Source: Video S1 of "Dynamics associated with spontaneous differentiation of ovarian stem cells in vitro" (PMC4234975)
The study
The authors scrape cells from the ovarian surface epithelium (OSE) of peri-menopausal women and of sheep, keep them in culture for about three weeks in DMEM/F12 with 20% fetal bovine serum, and follow the cells by staining, marker localization and live imaging. The scrapings are a mixed population: epithelial cells, red blood cells and small spherical cells that the authors regard as stem cells. In culture the authors distinguish attached fibroblast-like (mesenchymal) somatic cells and cells they call 'oocyte-like structures'.

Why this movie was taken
It is part of the live-imaging record of human OSE cultures, which were filmed for short periods at regular intervals. It is a single-panel, greyscale, transmitted-light movie (inverted microscope, Hoffman optics, X200 or X400), with no fluorescent marker and no treatment described. The frames carry no labels, clock or scale bar; the culture day, frame interval and scale are not stated for this file. Which cells in the field are oocyte-like structures and which are fibroblasts is not marked.

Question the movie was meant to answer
What, if anything, changes in the shape, surface and interior of the different cells over the recording, and do neighbouring cells interact?

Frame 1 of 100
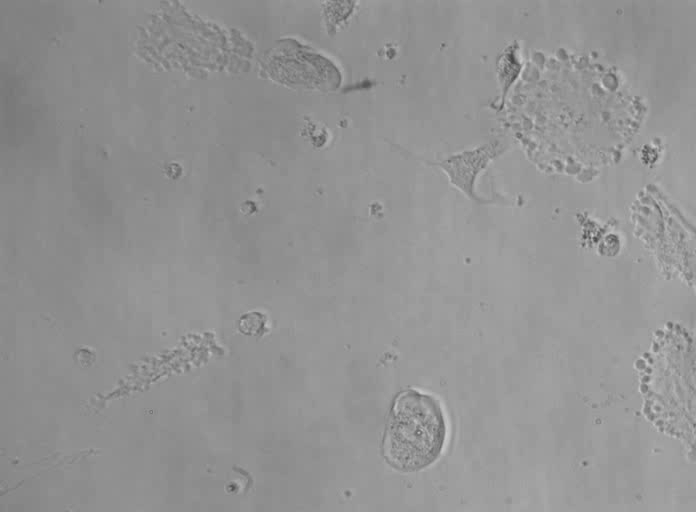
This is a sparse, mixed culture of cells scraped from the human ovarian surface, filmed without label, so contrast comes from thickness and refractive-index gradients. In general, attached mesenchymal cells spread by actin-driven protrusion and integrin adhesion, while actomyosin tension pulls the cortex inward. Where cortex and membrane separate, cytoplasmic pressure pushes out blebs, which can serve migration or accompany cell injury. The movie asks how these cell types change and whether neighbours interact.

At the start, the cells are in very different states. One fibroblast-like cell is spread and angular, with thin processes, one of them toward a large flattened cell. That flattened cell and others at the edges of the field carry many round, bleb-like vesicles around their margins, suggesting a poorly supported cortex and probably stress or degeneration, though a still cannot show whether the blebs are active. Two compact ovoid cells have granular cytoplasm and mostly smooth outlines, each broken by clear, organelle-poor zones. The lower one has such a zone at one end, perhaps a bleb or a leading protrusion, and a small round body inside that could be a nucleolus or a vacuole. The upper one has a clear rim at the end away from its vesicle-covered neighbour and a shallow clear bulge on one shoulder. Neither can be called oocyte-like from shape alone. Small spherical cells and granular clusters, probably cell remnants, lie between them.

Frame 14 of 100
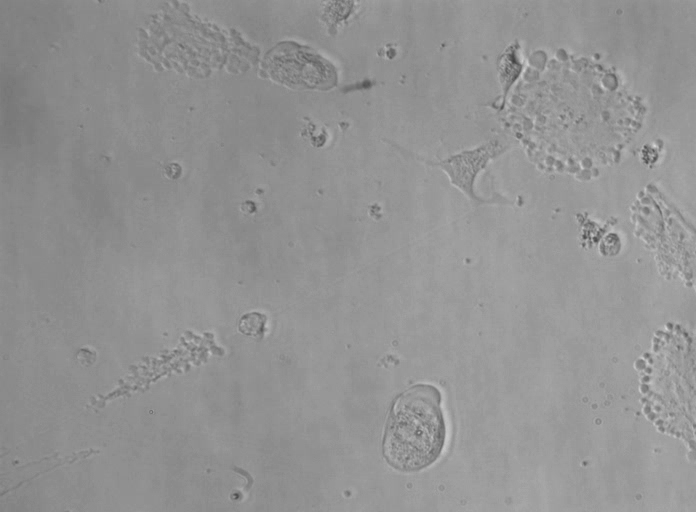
The lower ovoid cell is actively reshaping its cortex: the organelle-poor cap at one end grows outward and then broadens to one side, ending as a smooth, rounded lobe. Granules stay behind a curved boundary at its base. This fits a large bleb or blunt lobopodium, where cortical tension probably drives fluid cytoplasm into a weakly anchored stretch of membrane while organelles are held back. The growth builds over several frames rather than in one jump, so continued flow or actin assembly may contribute. The opposite end holds its place, so the cell has not migrated, and the small round body inside does not move measurably.

The upper ovoid cell draws in its far end slightly, and from about frame 9 a pale, rounded area opens and enlarges within its granular body near that end. It could be a bleb on the upper or lower face seen face-on, the rounding front of the granular body, or a vacuole. The vesicle-covered neighbour pushes a new bleb toward this cell and closes the narrow gap between them, but apposition alone does not show a junction or exchange.

The fibroblast-like cell keeps its processes almost unchanged. On the large flattened cell most blebs persist, but beside the spindle-shaped cell one bleb swells as the bleb next to it shrinks, so fluid may pass between them.

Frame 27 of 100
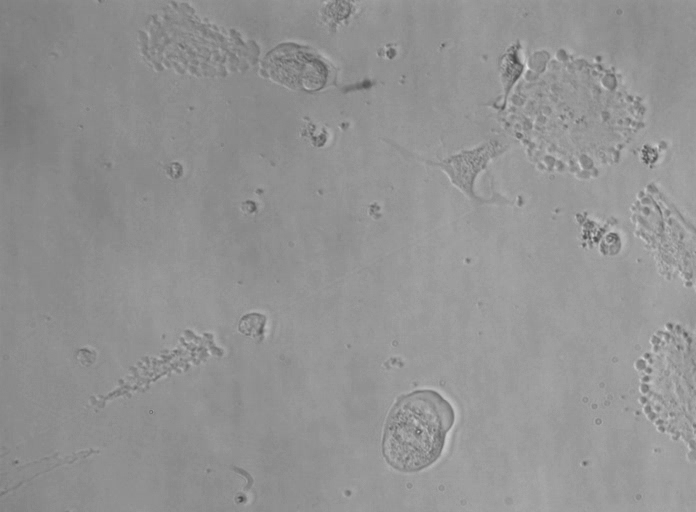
The lobe of the lower ovoid cell now travels around its cortex instead of lengthening. It shifts steadily from the end of the cell down one flank, where it bulges with a sharp notch at its leading edge, while the former tip flattens and sinks slightly. Granules still stay behind the curved inner boundary. This resembles the "circus movement" blebbing of dissociated embryonic cells: membrane probably peels from the cortex at the advancing side, while new actomyosin forms and contracts behind, pushing fluid cytoplasm onward. That makes a stable, directed lobopodium less likely, and the cell body still does not migrate.

The upper ovoid cell pulls its granular body back further from the end away from its neighbour, leaving a thin, clear, angular edge that may still be attached there. The pale, rounded area near this end gains a sharp rim and shifts until the rim reaches the adjoining flank. Its steady travel favours a bleb on the cell's face, or the rounded front of the granular body, over a nucleus.

The vesicle-covered cells are active too, on a smaller scale. The upper cell's neighbour swells its bleb at the contact into one of its largest, and on the large flattened cell the bleb beside the spindle-shaped cell keeps growing as its partner shrinks. Blebbing is therefore not confined to the ovoid cells, although only the lower one shows a clear lobe sweeping around it. The fibroblast-like cell barely changes.

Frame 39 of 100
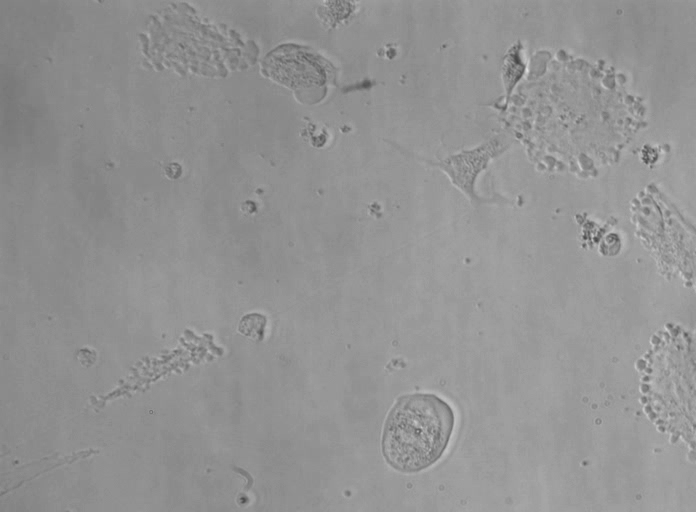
The two ovoid cells are now in opposite phases of the same blebbing behaviour. In the upper cell, a small bulge breaks out at about frame 30 on the flank near the end away from its neighbour, grows fast at first, then slows into a smooth, organelle-free lobe. Granules stop at its base, so cortical tension probably drives cytosol under detached membrane. The bulge opens just outside the rim of the rounded area seen earlier. Both are visible together for a few frames before the rim fades, so fluid probably passed from a bleb on the cell's face into the new flank lobe; rounding of the granular body remains possible. The thin edge beyond it remains.

In the lower cell, the lobe moves further down the flank and flattens until the notch disappears, leaving a smooth oval with a narrow clear rim. An actomyosin cortex has probably re-formed beneath the membrane and drawn it in. Such recovery argues against simple lysis, though not against stress.

Neither cell migrates. On the large flattened cell, the two blebs beside the spindle-shaped cell become one elongated bleb, and on its outer margin a new bleb opens beside the largest one. The fibroblast-like cell barely changes.

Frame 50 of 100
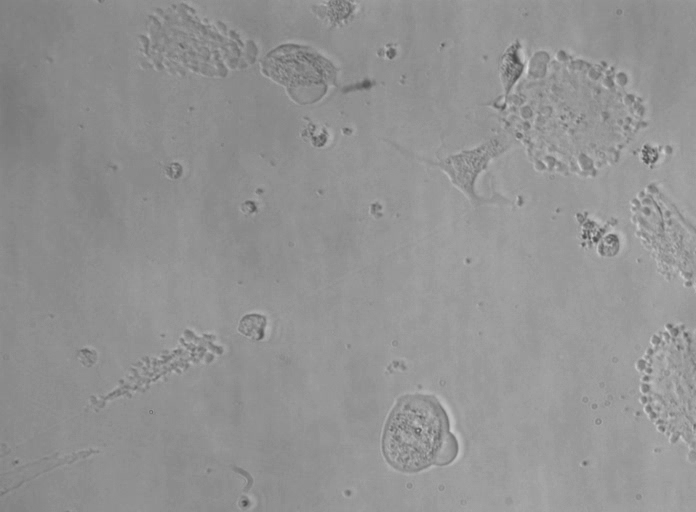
The lower ovoid cell's recovery was only a pause: its cortex fails again and a second bleb forms. The cell stays smooth at first, then a small bulge breaks out low on the same flank, beyond where the first lobe flattened, and swells quickly into a rounded, organelle-free lobe with a sharp notch above it. The flank behind draws in slightly as the lobe fills, so actomyosin there is probably squeezing fluid from the clear rim into newly detached membrane. A new break ahead of the old lobe, in the same direction of travel, supports circumferential blebbing, though progress is stepwise rather than smooth.

The upper cell's lobe enlarges more slowly, its base widening along the flank toward the vesicle-covered neighbour. Granular cytoplasm moves back toward the opposite end, as if pressure there has eased.

Both cell bodies stay in place, and the fibroblast-like cell is nearly unchanged. On the large flattened cell, the formerly largest marginal bleb shrinks while the new one beside it grows to a similar size, so some of this cell's blebs also retract, and one may drain into the next. No exchange between neighbouring cells is visible.

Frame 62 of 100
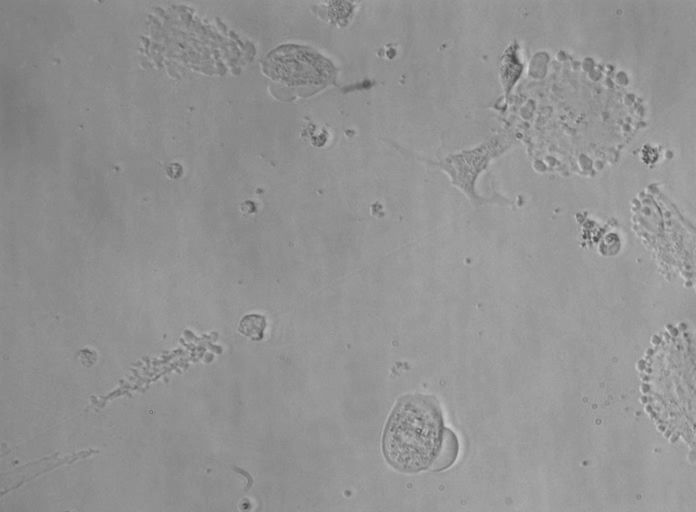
The upper ovoid cell now shows the travelling bleb behaviour already seen in the lower one. Its first lobe stops growing and sinks back, while a second clear bulge breaks out beside it, on the side toward the vesicle-covered neighbour. The two lie side by side with a notch between them. Cortex has probably re-formed under the older membrane and pushed cytosol into the freshly detached stretch, so each lobe feeds the next. A mechanical model of blebbing also predicts that a contracting bleb can raise pressure enough to start a second one [PMC4632591]. The new lobe does not fuse with the neighbour, whose own bleb at the contact shrinks a little, so that the gap begins to open.

The lower cell's second bleb, fast at first, now enlarges slowly by widening its base along the flank rather than bulging outward. Beside it the granular body draws in to a straighter boundary, and organelles still stay out, consistent with an intact cortex or cytoskeletal mesh holding them back while fluid drains past. The end where the first bleb began thins into a flat, clear edge.

Both cells stay in place. The large flattened cell swells another marginal bleb, and the fibroblast-like cell is unchanged.

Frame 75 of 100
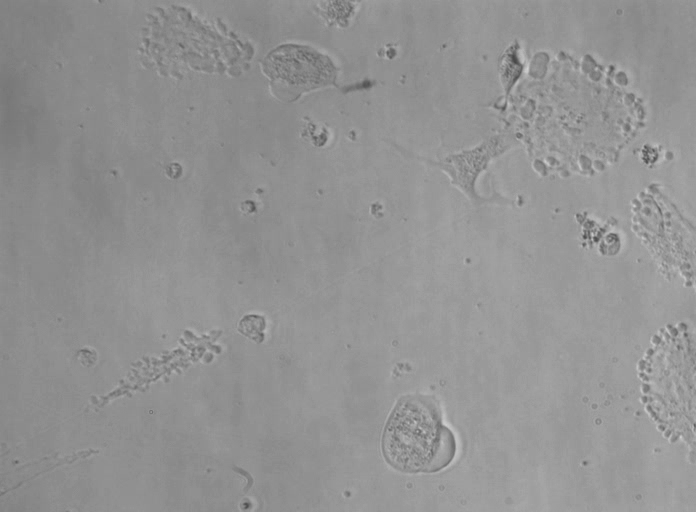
The upper ovoid cell completes the hand-over between its two blebs. The older one, on the side away from the vesicle-covered neighbour, sinks until that flank is nearly straight, while the newer one remains as a single clear lobe beside the neighbour. Granular cytoplasm now reaches closer to the recovered flank, so a contractile cortex has probably re-formed there. The lobe lies nearer the neighbour, but no fusion or transfer is visible.

The lower cell's second bleb changes from expansion to slow settling. It projects slightly less, its notch becomes shallower and its far edge blends into the rounded end of the cell. Its first lobe flattened in much the same way, so cortex is probably being rebuilt under this membrane too. Organelles still stay behind the inner boundary, and neither cell migrates.

The small rounded cell near the elongated, vesicle-covered remnant draws out a small knob at one side, perhaps another bleb. A few marginal blebs on the large flattened cell swell slightly, while the fibroblast-like cell stays unchanged.

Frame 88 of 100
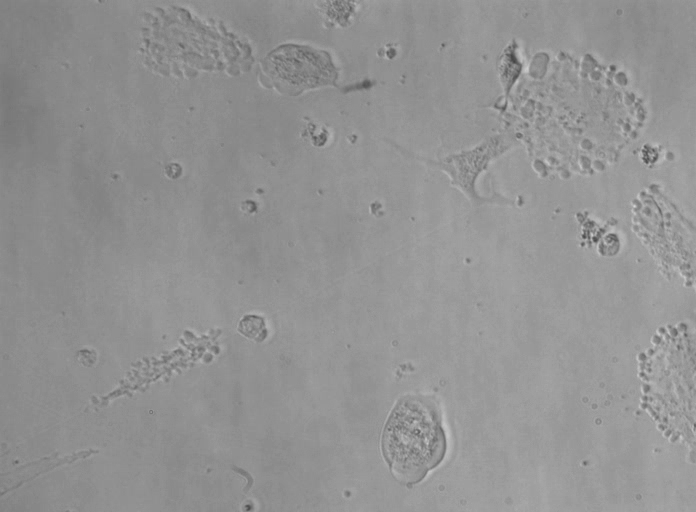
The lower ovoid cell now shows the travelling bleb behaviour most clearly: its flank lobe drains while a third clear lobe opens at the end of the cell opposite the first bleb. The flank lobe settles slowly at first. Then a small bulge breaks out at this end and grows quickly as the flank lobe shrinks to a narrow rim. This timing fits re-formed cortex squeezing cytosol into freshly detached membrane. The sites have now travelled about halfway around the cell in one direction, so random blebbing is less likely. Granules still stop at the lobe's base, and the cell body stays in place.

The upper cell's lobe also sinks as a smaller one appears further around, facing the vesicle-covered neighbour. A shallow clear bulge also rises on this cell's opposite flank, near its far end, so not every weak spot in the cortex lies on the travelling path. The neighbour opens a small bleb toward this cell in the same interval, but it was changing its blebs there long before, so an intrinsic cortical cycle in each cell explains this better than attraction or signalling.

The small rounded cell's knob broadens and shifts along its margin, so it may bleb similarly. The fibroblast-like cell keeps its shape.

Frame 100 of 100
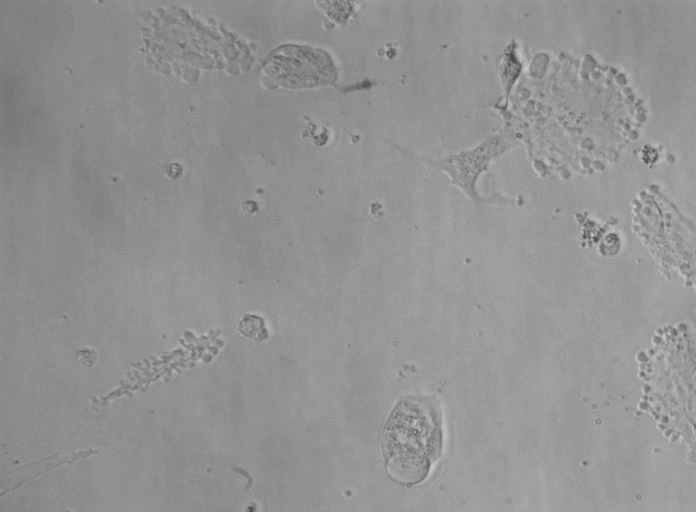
Both ovoid cells complete another hand-over of their travelling blebs. In the lower cell the old flank lobe drains until that side is nearly straight, while the lobe at the end opposite the first bleb swells quickly, then slows into a broad, clear cap. Rebuilt, contracting cortex on the flank probably drives cytosol into this cap, and the sharp curved boundary still holds the granules back. The upper cell's flank likewise flattens, leaving one small lobe at the end facing its vesicle-covered neighbour, and the shallow bulge on the opposite flank blends into the outline.

That neighbour swells a rounded bleb on its margin away from the contact, one more turn in its continuing bleb turnover, but nothing ties this to the ovoid cell. The small rounded cell keeps its knob.

Over the movie, the repeated recovery suggests that the ovoid cells still control their cortex, though stress remains possible. They do not migrate, and neither fusion nor transfer is visible. This behaviour alone cannot identify them as oocyte-like.

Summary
In this unlabelled, mixed ovarian-surface culture, two ovoid cells repeatedly reshape their cortex, while vesicle-covered cells turn over smaller blebs and the fibroblast-like cell barely changes. Each ovoid cell makes clear, organelle-poor lobes that swell, widen and sink as another opens further around the cell. This resembles the circus-movement blebbing of dissociated embryonic cells: membrane probably detaches from the cortex, actomyosin tension drives cytosol in, and a rebuilt cortex pulls the membrane back. A mechanical model predicts that a contracting bleb can trigger the next [PMC4632591].

In the lower cell, a cap at one end (frames 1–14) travels down one flank by frame 27 and flattens by 39. A second lobe forms lower on that flank from about frame 44, and a third occupies the opposite end from about frame 80, so the sites cover roughly half the circumference. In the upper cell, a pale rounded area (frames 9–30), perhaps a face-on bleb, gives way to a flank lobe from frame 30, which passes to a second from about frame 52 and a small third by 88–100. Neither cell migrates. The frame interval is unknown, so rates cannot be given.

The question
The movie answers the question partly. Shape and surface clearly change in the two ovoid cells (frames 14, 27, 50, 75, 88 and 100). Vesicle-covered cells keep their overall shape, but some blebs swell, join or shrink, while the fibroblast-like cell is nearly static. Inside the ovoid cells, granular cytoplasm shifts as lobes fill and drain but is held at their bases; finer internal changes are uncertain because the view is a projection. On interaction, the upper cell's neighbour closes the narrow gap with its own bleb (frames 8–50), and the gap reopens as that bleb shrinks (56–75). Later the upper cell's lobe turns toward it (frames 75–100), but no fusion, transfer or linked response can be established. The isolated lower cell blebs similarly, so contact is not required. Cell identity, including oocyte-like status, cannot be settled without markers.

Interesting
First, lobes in both ovoid cells progress around the margin in the same rotational sense (clockwise as imaged). In a companion movie, an ovoid cell captioned as an oocyte-like structure also passes its lobe around in this sense, in two similar rounds about 160 frames apart. This could reflect a chiral actomyosin cortex, but three cells are few. The small rounded cell's knob shifts slightly the other way, and the upper cell also bulges off the path (frames 79–94), so confidence is low. Scoring direction in many cells, with and without formin inhibition, would test it.

Second, granules stop at a sharp boundary beneath each lobe (clearest in frames 50, 75 and 100), even in long-lived lobes. A retained cortical mesh may filter organelles. The companion cell's lobes appear to admit granules, so the filter may vary between cells. I am confident of the exclusion here, moderately so of the cause. Live actin and membrane labels, plus tracer particles of graded size, would test it.

Third, the vesicle-covered cells are not simply inert. On the large flattened cell, one bleb grows as its partner shrinks (frames 1–36), and the largest marginal bleb shrinks as a new one grows beside it (frames 33–56), whereas many other blebs persist. Fluid may be shared between blebs under a weak cortex, either in living cells or in dying ones; confidence is low to moderate. In human embryonic stem cells, healthy and apoptotic blebs form in similar times (about 8 and 7 s), and mitochondrial and caspase markers identified which cells were dying [PMC6414319]. The same markers, with actin imaging and myosin inhibition, could distinguish these possibilities here.

